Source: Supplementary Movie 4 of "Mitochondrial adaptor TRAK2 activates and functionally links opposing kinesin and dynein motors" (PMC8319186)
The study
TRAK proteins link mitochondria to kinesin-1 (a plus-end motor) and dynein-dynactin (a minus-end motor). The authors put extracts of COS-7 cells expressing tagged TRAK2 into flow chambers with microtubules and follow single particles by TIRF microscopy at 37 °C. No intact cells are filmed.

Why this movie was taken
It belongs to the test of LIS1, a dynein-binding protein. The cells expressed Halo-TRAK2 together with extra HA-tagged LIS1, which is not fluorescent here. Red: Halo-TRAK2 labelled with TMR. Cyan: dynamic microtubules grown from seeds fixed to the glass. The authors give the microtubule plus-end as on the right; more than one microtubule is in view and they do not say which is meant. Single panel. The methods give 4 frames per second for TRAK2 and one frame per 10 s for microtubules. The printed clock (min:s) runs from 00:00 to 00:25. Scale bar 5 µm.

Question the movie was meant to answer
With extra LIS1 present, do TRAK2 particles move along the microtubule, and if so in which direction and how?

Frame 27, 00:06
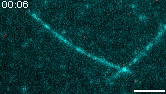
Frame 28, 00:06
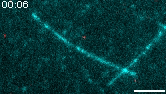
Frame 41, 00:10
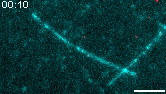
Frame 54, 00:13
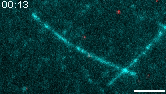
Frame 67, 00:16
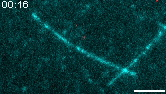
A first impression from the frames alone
The growing tip carries a faint hooked extension, which could hide lattice and inflate the apparent 18 µm/min growth. Seen: in the close-ups of the second microtubule image, the bright tip is followed by a dim signal that bends sharply to one side for roughly 1-1.5 µm; in the next image the tip is straight and 3 µm longer. Inference: this may be a floppy or curved tip, blurred by motion or partly out of the illuminated layer. If that length already existed, true growth over the interval would fall to about 1.5-2 µm, close to the 1.5 µm gained by the crossing filament, and would remove much of the puzzling difference between the two tips. Established: growing ends can be tapered and curved, though a micron-scale curl would be unusual and thermal bending is simpler.

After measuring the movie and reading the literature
Hook at growing tip: not shown real
A faint bent tail at one growing microtubule tip, seen in one of three images, cannot be told apart from background specks and holds too little visible tubulin to explain the tip's roughly 3 micrometre jump.

What cannot be settled comes first: the hook exists in one of three tubulin exposures of one tip. The 40 frames showing it are one held image, and no raw or faster tubulin data are available.

A microtubule is a stiff rod at this scale. The first reader saw a dim, sharply bent trail past a growing tip and suggested that it was already-built lattice, so that the tip's next jump of about 3 µm was largely false.

The trail can be traced for about 1.25 µm, but evidence that it is real is borderline. Free path searches find equal trails in much of the background, an 8-row path test gives p=0.07-0.28, and the distal part alone gives p=0.085 among 3,151 background paths. Against my reading, a 5-row test gives p=0.029, a local box test 0.031, a post hoc template 0.0085, and the hook box slightly exceeds 95% of 288 control boxes. A line at 20-30% of shaft brightness is near the detection limit, so a thin extension could be missed.

I first took the image before as decisive, because a hand-chosen corridor was equally bright there. An automatic path does not bear that out: image 1 is ordinary for background, and image 3 is darker than about 95% of matched paths, as a straightened hook would leave it. Background plus blur remains likeliest, but not proven.

The growth claim can be judged more firmly. Fluorescence past the crossing, hook included, equals about 1.6 µm of lattice in image two and 4.1-4.2 µm in image three; the gain is 2.3-3.1 µm across plausible shaft densities, against 2.96 µm by edge position. Visible hook lattice is about 0.3 µm. So, for this one tip and interval, the hook cannot cut growth to 1.5-2 µm unless most of its length was above the TIRF layer, which is untested. The crossing filament gained 1.48 µm. Why they differ is untested.

Thermal bending is not the simple cause: so sharp a bend costs hundreds to thousands of kT. Curved, thin ends that straighten are known with kinesin-5 (PMC4600729), and would make this a known kind.

None of 4 other movies shows a hook, but only 2 have clear plus-end growth. The paper's figures and supplements that I opened do not describe one; its kymographs show uneven tip steps and tips that dim and return.

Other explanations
1. Real thin curved protofilament extension, about 15%. For: signal about 0.2-0.36 of shaft, gone when the tip is straight; curved ends known with kinesin-5 (PMC4600729). Against: one exposure, borderline tests, no repeat.

2. Tip partly lifted from the TIRF layer, so length is hidden in image 2; about 15%, and the only rival that would rescue the first reader's growth argument. For: rigor kinesin holds the shaft while the new end past the crossing may be free; tips in Supplementary Fig 2b brighten, dim and return. Against: the last visible stretch is bright, area 464 against 422 in image 3; out-of-plane length was not measured and cannot be here.

3. Intact lattice bent about 75° by heat, about 2%. Against: r.m.s. bend 1-3° over 1.3 µm and about 850-8,500 kT for that bend over 0.5 µm, for persistence lengths 0.5-5 mm; full shaft brightness expected.

4. Separate dim filament or aggregate, about 3%. Image 1 shows a dim patch at x 134-141, y 79-83, with a gap at background level (52.7) between it and the tip. An already bent or lifted end in image 1 is not excluded.

5. Drift or compression: drift 0.4 px or less, held frames nearly constant; unlikely.

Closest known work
PMC4600729 (opened), Kinesin-5 is a microtubule polymerase: plus ends curved by at least 90° in 34 of 47 microtubules with kinesin-5 and 0 of 38 with kinesin-1; curved ends straighten as they grow. Same: the idea of a thin curved end that straightens. Differs: many events followed in time with bound kinesin-5-GFP; here one faint exposure of labelled tubulin in lysate with extra LIS1. Nothing is left as established new.
PMC7041679 (opened in passages): CLASP2 binds curved protofilaments; cites EM of curved ends, no micron hook in TIRF in those passages.
PMC3712912 (opened in passages): same laboratory's TIRF growth assay; no hook in those passages.
PMC7387542, PMC6742484, PMC5175155 (not opened, abstracts only): flared or tapered ends; splitting by surface kinesin-1.

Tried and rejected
My first claim that the distal hook is the same patch seen 10 s before: withdrawn as decisive. It used a hand-chosen corridor (67.6 vs 67.0); the automatic path gives 59.1 in image 1, ordinary for background, and the local pixel correlation is 0.01.
Frames 28-67 as 40 repeats: one held exposure.
Template p=0.0085 as proof: post hoc, includes tip blur.
Noise of 0.05 µm for the hook box: too small; 288 control boxes give s.d. 0.15 µm. The matching control for the large corridor found no filament-free site, so its systematic error is not measured.
Bright last segment as folded lattice: area 464 is above the shaft's 95th percentile (416), but width is normal and the same stretch is 422 in image 3.
Edge fit in image 1 failed (0.91 +- 2.41 px). Movie 3 tip fits unstable for one filament. Movie 6 not opened: unlabelled microtubule.

